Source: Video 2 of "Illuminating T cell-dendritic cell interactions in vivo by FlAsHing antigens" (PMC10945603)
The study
The authors add a short tetracysteine tag to antigenic peptides, which fluoresces when bound by the dye FlAsH, and use it to follow peptide on mouse dendritic cells (DCs) and T cells in culture and in lymph nodes.

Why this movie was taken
It tests two T cell types of different specificity near DCs carrying both of their peptides. DCs were labelled with ReAsH (red), loaded with tagged OVA peptide (OVA-CACA) and untagged LCMV GP61-80 peptide, treated with FlAsH (green, marks the tagged OVA peptide) and injected into mouse footpads. Naïve OTII T cells (blue, OVA-specific) and SMARTA T cells (magenta, GP61-80-specific) were injected intravenously 1:1. Popliteal lymph nodes were removed 18 h later, sectioned, and imaged live by confocal microscopy at 37 °C. Gray is a computed 3D surface of the DC. Single panel; scale bar 5 µm. The printed clock, read as h:mm:ss, runs from 0:00:00 to 1:03:10; the caption gives 4 h of imaging in total.

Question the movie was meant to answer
How do the two T cell types behave around the DC, and where is the FlAsH signal over time?

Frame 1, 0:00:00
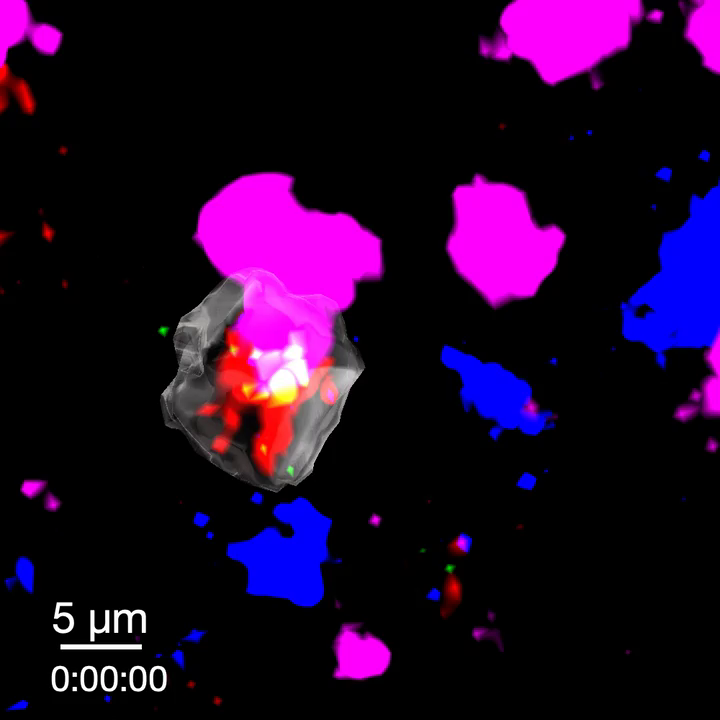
A dendritic cell (DC) in a lymph node displays peptides on MHC class II, and CD4 T cells crawl over it, scanning with their receptors. Recognition normally makes a T cell slow down and build a synapse, and in other work T cells can also strip peptide-MHC from the DC by trogocytosis. This DC was loaded with two peptides, so OTII cells (OVA-specific) and SMARTA cells (GP61-80-specific) can both find their antigen on it. Only the OVA peptide carries the FlAsH tag, so the test is whether both clones engage the same DC and whether tagged peptide goes only to OTII.

About 18 h after transfer, a two-lobed SMARTA mass already lies broadly against one side of the DC, consistent with an established contact. It covers about twice the area of a free SMARTA cell nearby, so it is probably two cells pressed together. The nearest OTII cell sits at the opposite side, within about a micron but not clearly attached; an elongated OTII cell nearby has the shape of a crawling cell. FlAsH is concentrated in a few clumps overlapping the DC's ReAsH, so most OVA peptide is probably still with the DC, perhaps in endosomes. Some clumps also overlap the SMARTA mass, but overlap in depth could explain that, so it is not evidence of transfer. No OTII cell visibly carries FlAsH yet.

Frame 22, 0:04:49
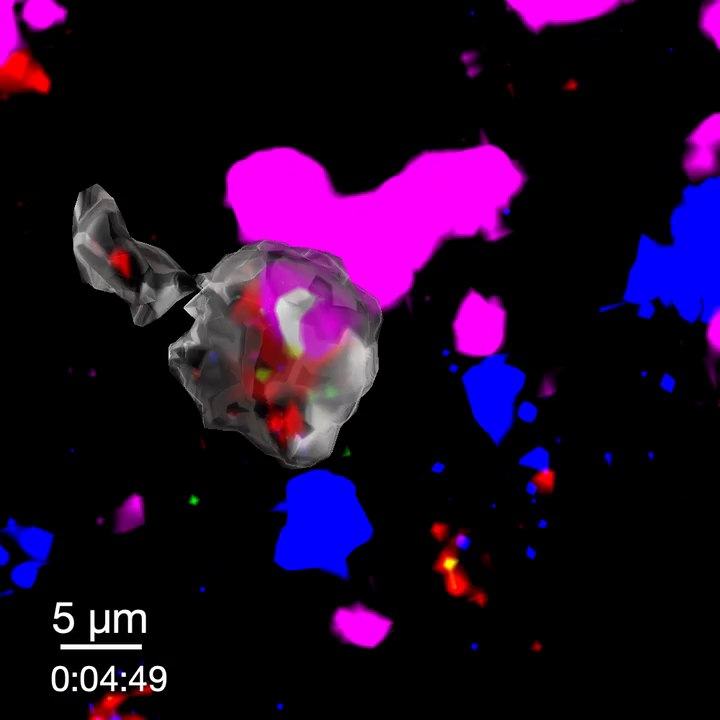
The SMARTA contact with the DC holds while another SMARTA cell joins the attached mass. This neighbour sat several microns away until about 0:02, then met the mass by 0:02:45, and their outlines have since merged, though depth overlap could exaggerate this. It has reached the other T cells rather than the DC surface, so this is T-cell clustering; whether it recognises antigen here is unclear.

At the opposite side, the nearest OTII cell has rounded up and closed most of its gap to the DC, briefly pointing thin tips toward it. It is probably probing or starting a contact, so one DC may be engaging both clones, but a stable synapse is not shown. Elsewhere, what is probably a single SMARTA cell crawls past an OTII cell at roughly 5 µm/min, showing that motility persists.

FlAsH still lies mainly with the DC's ReAsH, with no convincing transfer to OTII. The DC's side arm contains ReAsH and may be a dendrite, but its intermittent appearance could reflect surface reconstruction.

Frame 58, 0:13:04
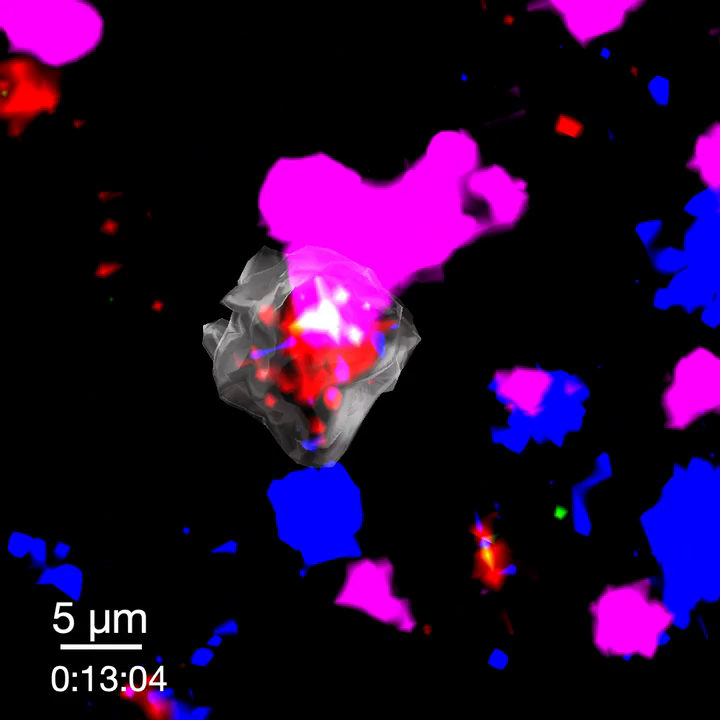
The DC now holds both clones at once, at opposite sides. The nearest OTII cell is still up to about a micron off at 0:06:11, reaches the DC's tapered end by 0:06:52 and is still abutting it at 0:13:04, barely displaced while other T cells keep moving. This persistence fits antigen-driven arrest better than passing contact, although the interface is narrow and no synapse can be identified.

The SMARTA cells keep their broad contact. The SMARTA cell that was crawling nearby probably visits them: it vanishes as a lobe appears on the cluster by 0:05:30, the lobe lies along the DC's flank at 0:06:11, and a free cell of similar size is back by 0:06:52 and crawls off. This looks like brief scanning, though a passing protrusion remains possible.

FlAsH stays mainly within the DC outline, most strongly where DC and SMARTA signals overlap. The rendered surface varies in transparency, so brightness shows neither peptide accumulation nor transfer to SMARTA. One round FlAsH spot without ReAsH appears beside the OTII cell only at 0:12:22, perhaps shed material. The contacting OTII cell itself carries no clear FlAsH.

The side arm keeps returning at 0:06:52, 0:10:59 and 0:12:22 in the same place with ReAsH specks inside. At 0:10:59 it runs on to a second ReAsH-bearing body, probably another DC, which supports a real process between the cells.

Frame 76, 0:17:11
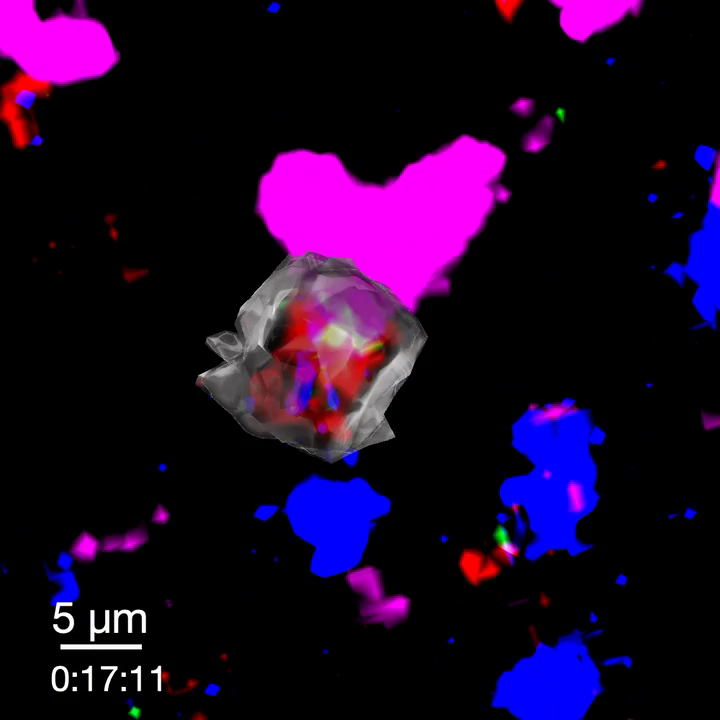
The two clones now hold the DC differently. The SMARTA cells keep their broad contact and two-lobed form, so their attachment looks anchored. The OTII cell stays beside the DC but is less secure: it abuts or nearly abuts the DC's tip until about 0:15:48, then narrows at its far end and is separated by up to about a micron, with one small OTII fragment between them. It may be loosening or keeping a thin tether, which weakens the earlier case for firm arrest. A small SMARTA body crosses over this OTII cell between 0:13:45 and 0:15:07 without dislodging it.

Away from this DC, a SMARTA cell passes an OTII cell at roughly 5–6 µm/min and then leaves view, more like brief scanning than stable pairing. That OTII cell later elongates toward ReAsH- and FlAsH-bearing material, probably a DC fragment or process, which is at its most strongly FlAsH-labelled at 0:13:45. By 0:17:11 a FlAsH spot lies at the OTII edge, suggesting antigen contact but not uptake.

Within the DC, FlAsH clumps shift but remain mostly with ReAsH. They look dimmer under a more opaque surface, so peptide loss cannot be inferred. At 0:15:48 the side arm again links this DC to the second ReAsH-bearing body.

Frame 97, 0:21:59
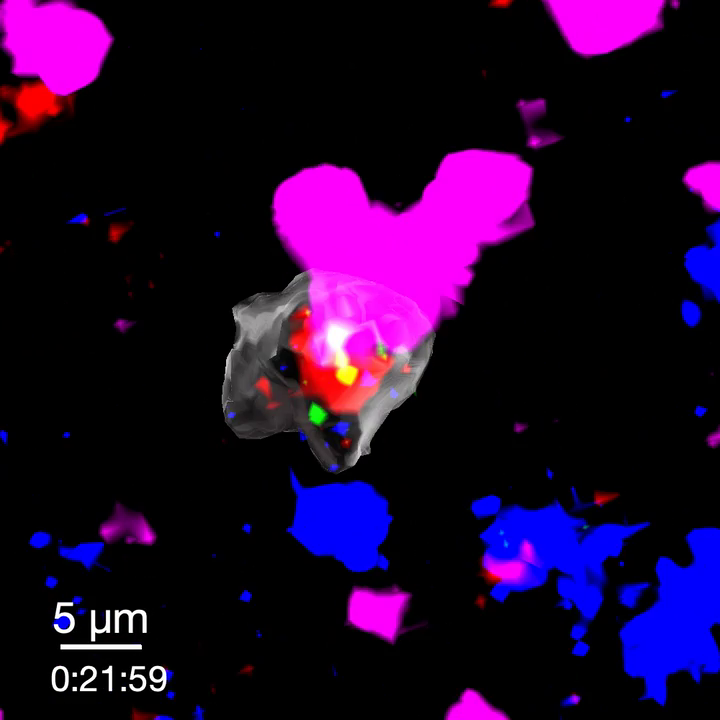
The OTII cell keeps re-engaging the DC rather than letting go. It abuts the DC's tip again by 0:17:52 and stays at or near it through 0:21:17; at 0:21:59 a gap of about 0.7 µm reopens while a thin protrusion points toward the DC. My "loosening" reading was too strong: this looks like a small, dynamic contact, unlike the broad SMARTA attachment. The deepening notch between the SMARTA lobes fits neighbouring cells pulling apart at their far ends while still anchored.

A ReAsH-bearing side arm, reaching roughly 9–12 µm from the DC, rejoins its surface at 0:18:32–0:19:13, then disconnects. ReAsH specks remain nearby, so it may be a thin dendrite that the reconstruction joins only intermittently.

Away from this DC, the other OTII cell contracts from its elongated form and lingers beside the ReAsH-bearing material. FlAsH overlaps its edge or body at most time points from 0:17:52, most strongly as one compact spot at 0:17:52 and another at 0:20:36, and only as small specks by 0:21:59. This is suggestive of peptide capture, but depth overlap remains possible. Most FlAsH is still within the DC.

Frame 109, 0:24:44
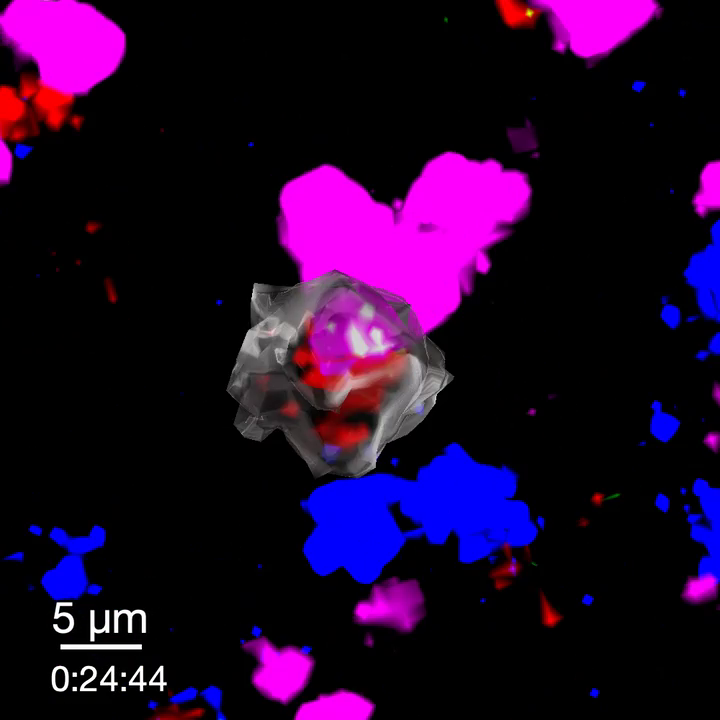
A second OTII cell now joins the first beside the DC, much as another SMARTA cell joined the cluster at the opposite side. It leaves the ReAsH-bearing material and crawls about 5 µm toward the DC in under three minutes, roughly 2 µm/min. It extends a thin process toward the first OTII cell by 0:23:21 and abuts it by 0:24:44. It has not clearly reached the DC, so attraction to this DC or its neighbour is only a guess.

FlAsH and ReAsH overlap this cell strongly at 0:22:40, but the ReAsH material stays nearly in place as the cell moves off, and no clear FlAsH remains on its body. This weakens my suggestion of peptide capture.

The first OTII cell regains contact with the DC's tip by 0:22:40 and keeps it. A cleft nearly isolates the outer SMARTA lobe at 0:24:03. That lobe is probably the cell that joined by 0:02:45, attached to the cells lying broadly on the DC. FlAsH within the DC fluctuates, without a clear trend.

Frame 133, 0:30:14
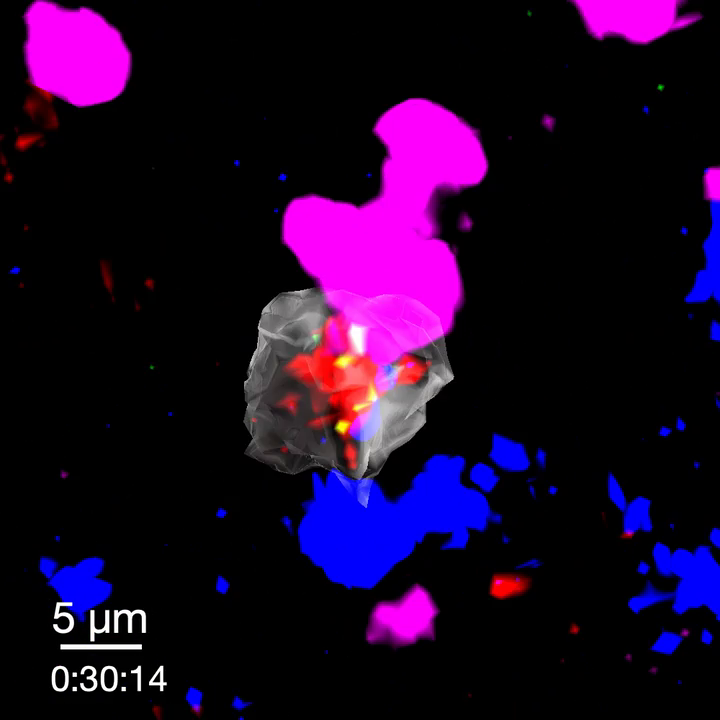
The outer SMARTA cell begins pulling away while the rest of the cluster keeps the broad DC contact. The joined form changes little until about 0:28:10. The outer cell then stretches, and by 0:30:14 its body has shifted about 4 µm, leaving a narrow neck, about 3 µm wide, to the anchored cells. This supports reading the outer lobe as a separate cell: it is probably resuming migration, with the neck perhaps its trailing uropod.

The first OTII cell opens a gap of about 0.5–0.8 µm from the DC at 0:26:06–0:27:29, is back in contact by 0:28:10, and by 0:30:14 sends pointed protrusions up to and under the DC's tip, a closer engagement than before. The second OTII cell separates from it at 0:27:29 and rejoins by 0:28:10, still without clearly touching the DC.

FlAsH spots flicker in the OTII-facing part of the DC, some near OTII signal at 0:30:14, but no more than they did earlier, as at 0:19:13 and 0:21:59. There is therefore no sign of antigen moving toward that contact. Neither OTII cell body clearly carries FlAsH.

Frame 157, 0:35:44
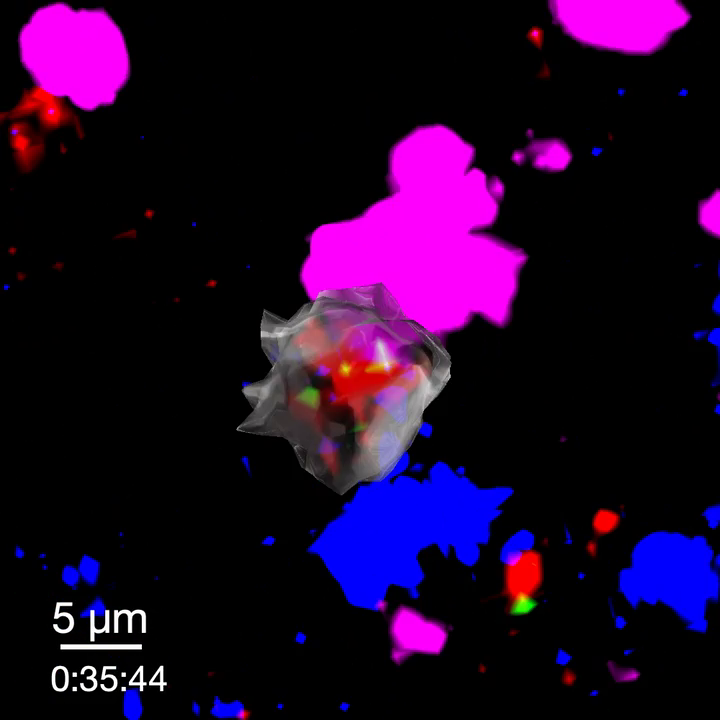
The outer SMARTA cell does not leave. Its neck to the anchored cells is thinnest at 0:30:55, thickens by 0:31:37, and by 0:32:59 the bodies are broadly rejoined. My reading that it was resuming migration was therefore premature; it was probably a stretch and recoil while still attached to its neighbours. From 0:34:22 the cluster sends out a new lobe beside the DC, reaching roughly 4 µm by 0:35:44, so these cells remain protrusive while the DC contact holds.

Opposite, the two OTII cells draw into one almost continuous mass by 0:32:59 and stay at the DC's tip. At 0:35:44 small OTII pieces also lie along its flank, perhaps fine protrusions widening the contact.

Within the DC, some FlAsH spots now lie apart from ReAsH, which may mean peptide in separate compartments, though the spots shift between frames. FlAsH also marks ReAsH-bearing material beside the OTII pair from 0:34:22, but neither T cell body clearly carries it.

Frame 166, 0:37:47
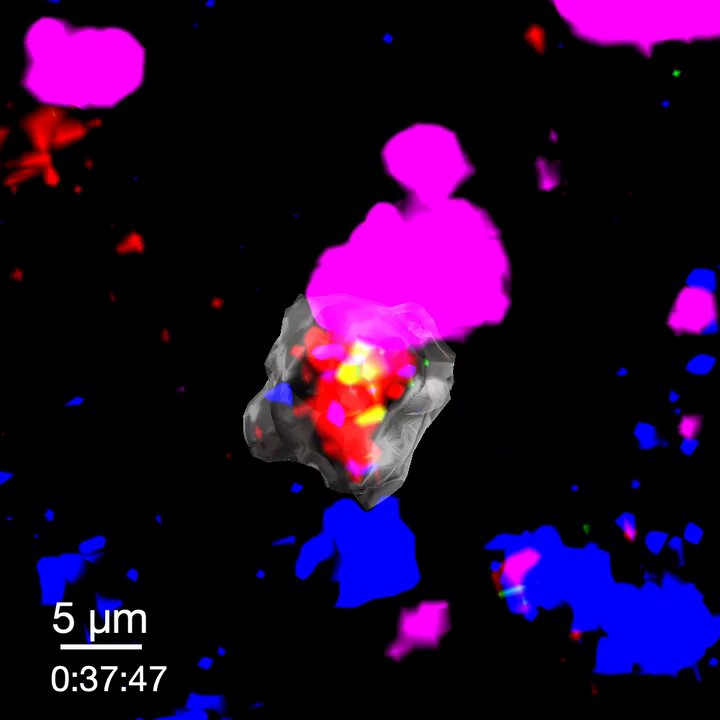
The OTII pair breaks up: one cell stays at the DC's tip while its partner probably crawls away. They still form one mass at 0:36:25. By 0:37:06 the partner stretches out, looking fragmented, and by 0:37:47 it lies beyond a clear gap, having shifted about 5 µm in under a minute and a half and met a third OTII cell. The remaining cell keeps only a narrow contact, and the OTII pieces along the DC's flank are gone, which weakens my widening-contact idea.

The departing cell now overlaps the ReAsH-bearing material, with a FlAsH streak coinciding with its edge. It may be sampling this antigen again, but overlap in depth could explain this, so uptake remains unproven.

Opposite, the SMARTA cells narrow again to a thin neck, while the recent side lobe is absorbed into a rounded body still broadly on the DC. FlAsH inside the DC again mostly coincides with ReAsH near that contact, weakening the separate-compartment idea.

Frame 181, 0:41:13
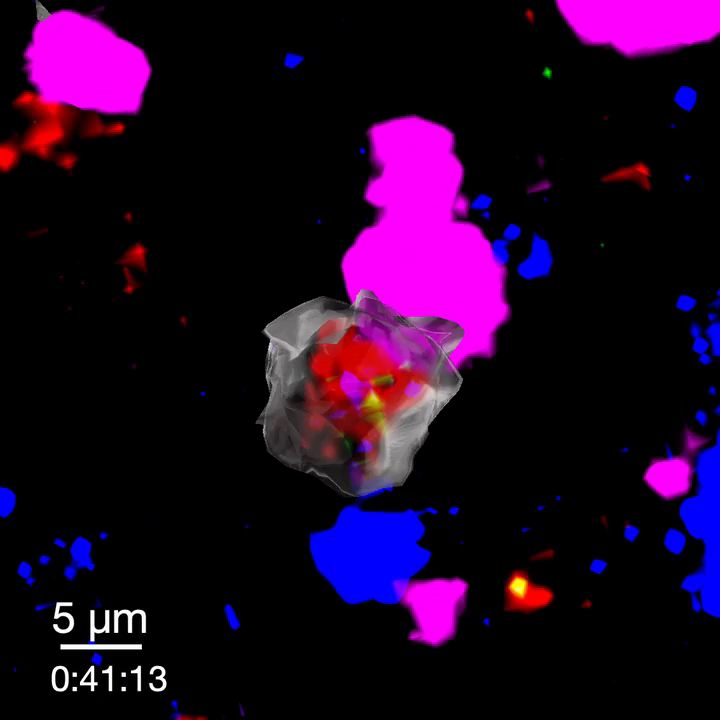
The second OTII cell abandons the antigen-bearing material and leaves its peptide behind, while the first stays at the DC. The departing cell clears the ReAsH-bearing material by 0:39:09, and its trailing edge, merged with the third OTII cell, retreats about 12 µm over the interval. A FlAsH streak lies just behind it at 0:38:28, but by 0:41:13 a bright FlAsH spot sits on the ReAsH material with no OTII cell there. This argues further against lasting uptake; the cell more likely sampled it and moved on.

The first OTII cell abuts the DC through 0:40:31, then a gap of about half a micron opens, with a small OTII piece between. A small SMARTA body, which has lingered within about 2 µm of its far side since the start, now touches it.

The SMARTA neck thickens again by 0:39:09, and a side lobe extends and retracts within about two minutes. The SMARTA contact narrows toward one shoulder of the DC but holds. The DC's surface briefly spreads into pointed folds at 0:39:50, perhaps membrane veils, though reconstruction could contribute. Its FlAsH remains internal, without a clear trend.

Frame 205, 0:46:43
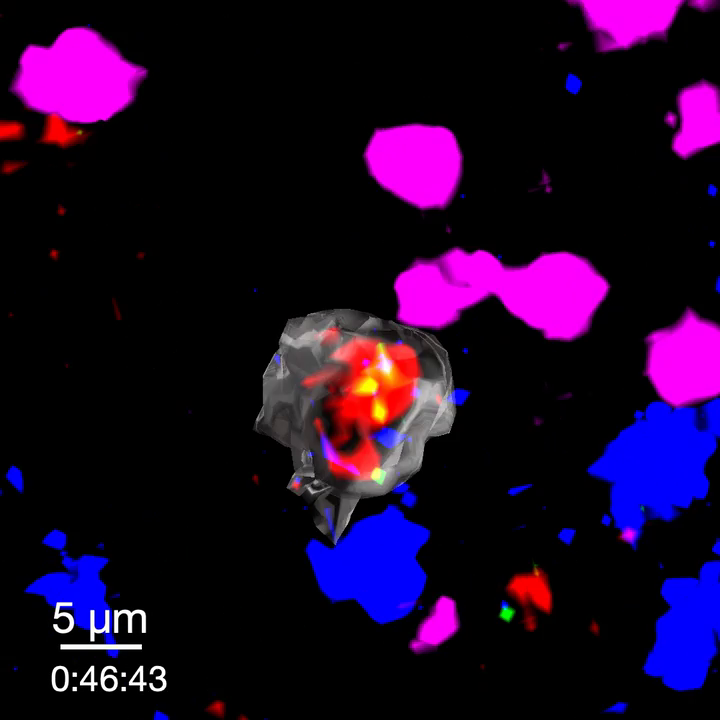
The SMARTA cluster is breaking up, and its hold on the DC shrinks from a broad interface to a narrow contact at one shoulder, with a brief gap of about 0.7 µm at 0:43:58. A body emerges from the DC-side mass at 0:42:35, then clears it by about 6–7 µm by 0:43:58, roughly 5 µm/min, and settles beside the OTII cells. The outer SMARTA cell finally detaches by 0:44:39, leaving a thin strand that is later lost. What remains stretches away from the DC into two necked lobes with about twice the area of each freed body, so it is probably a pair. The cluster therefore held about four cells. This suggests weakening arrest, though not loss of antigen recognition.

The OTII cell instead renews its contact: a protrusion reaches the DC's tip by 0:41:54, the tip overlaps it by 0:42:35, and it stays at or within a quarter-micron of it, with a pointed DC process overlapping it at 0:46:43.

FlAsH remains mostly with the DC's ReAsH. Spots gather in the OTII-facing part at 0:46:01 but only one is left at that edge by 0:46:43, so this is a flicker, and the OTII body carries no clear FlAsH. Transfer is not shown.

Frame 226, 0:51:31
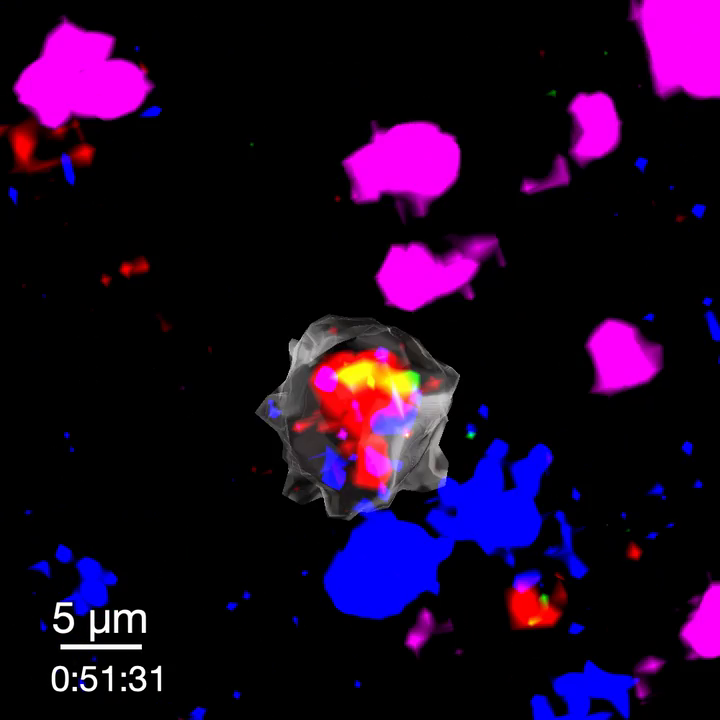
The contacts now favour OTII. The last SMARTA cell lets go of the DC while a second OTII cell arrives. The necked SMARTA form parts by 0:47:24, so it was a separating pair; its outer member joins SMARTA cells passing over the neighbouring OTII cells. The remaining one is off the DC at 0:47:24, touches its shoulder again from 0:48:05 to 0:50:09, then is separated by about 1 µm from 0:50:50. It may return, and detachment need not mean that it failed to recognise antigen.

The first OTII cell stays at the DC's tip, apart from a gap of about half a micron at 0:48:05–0:48:46. Another, after lingering near SMARTA cells, covers roughly 9 µm from 0:49:27 to 0:51:31 and reaches both that cell and the DC's flank, sending out blunt protrusions. Attraction to antigen or to its neighbour is possible, but chance encounter also fits.

As it travels, this cell overlaps FlAsH- and ReAsH-bearing material between 0:48:46 and 0:50:50, yet arrives without clear FlAsH on its body, suggesting brief sampling. Within the DC, FlAsH remains largely with ReAsH, away from the OTII contacts.

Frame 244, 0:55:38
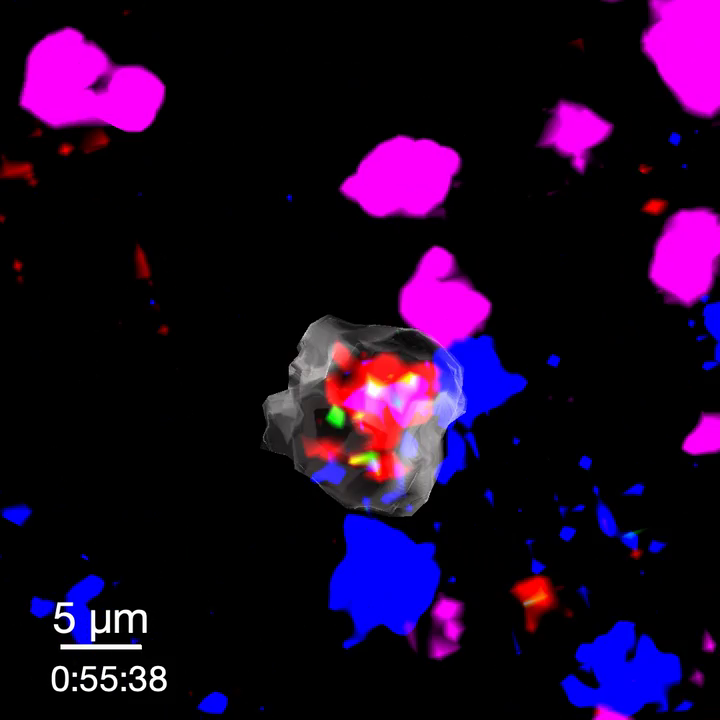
Both clones now meet at the same DC shoulder, so the contacts no longer favour OTII alone. The second OTII cell separates from the first and travels about 7–8 µm along the DC's flank, roughly 2 µm/min. It loses and regains contact on the way; by 0:54:57 part of it overlaps the DC surface, and the overlap grows by 0:55:38. This fits crawling over the DC in search of peptide-MHC, or the start of a broader contact, but arrest is not yet shown.

The SMARTA cell that had let go returns to the shoulder by about 0:54:57, then abuts both the DC and this OTII cell. Its detachment was therefore temporary, supporting intermittent engagement. The first OTII cell stays at or very near the tip.

Within the DC, FlAsH breaks into several spots, and one lies apart from ReAsH at 0:54:57 and 0:55:38, modestly reviving the separate-compartment idea. Neither OTII body clearly carries FlAsH beyond the DC outline.

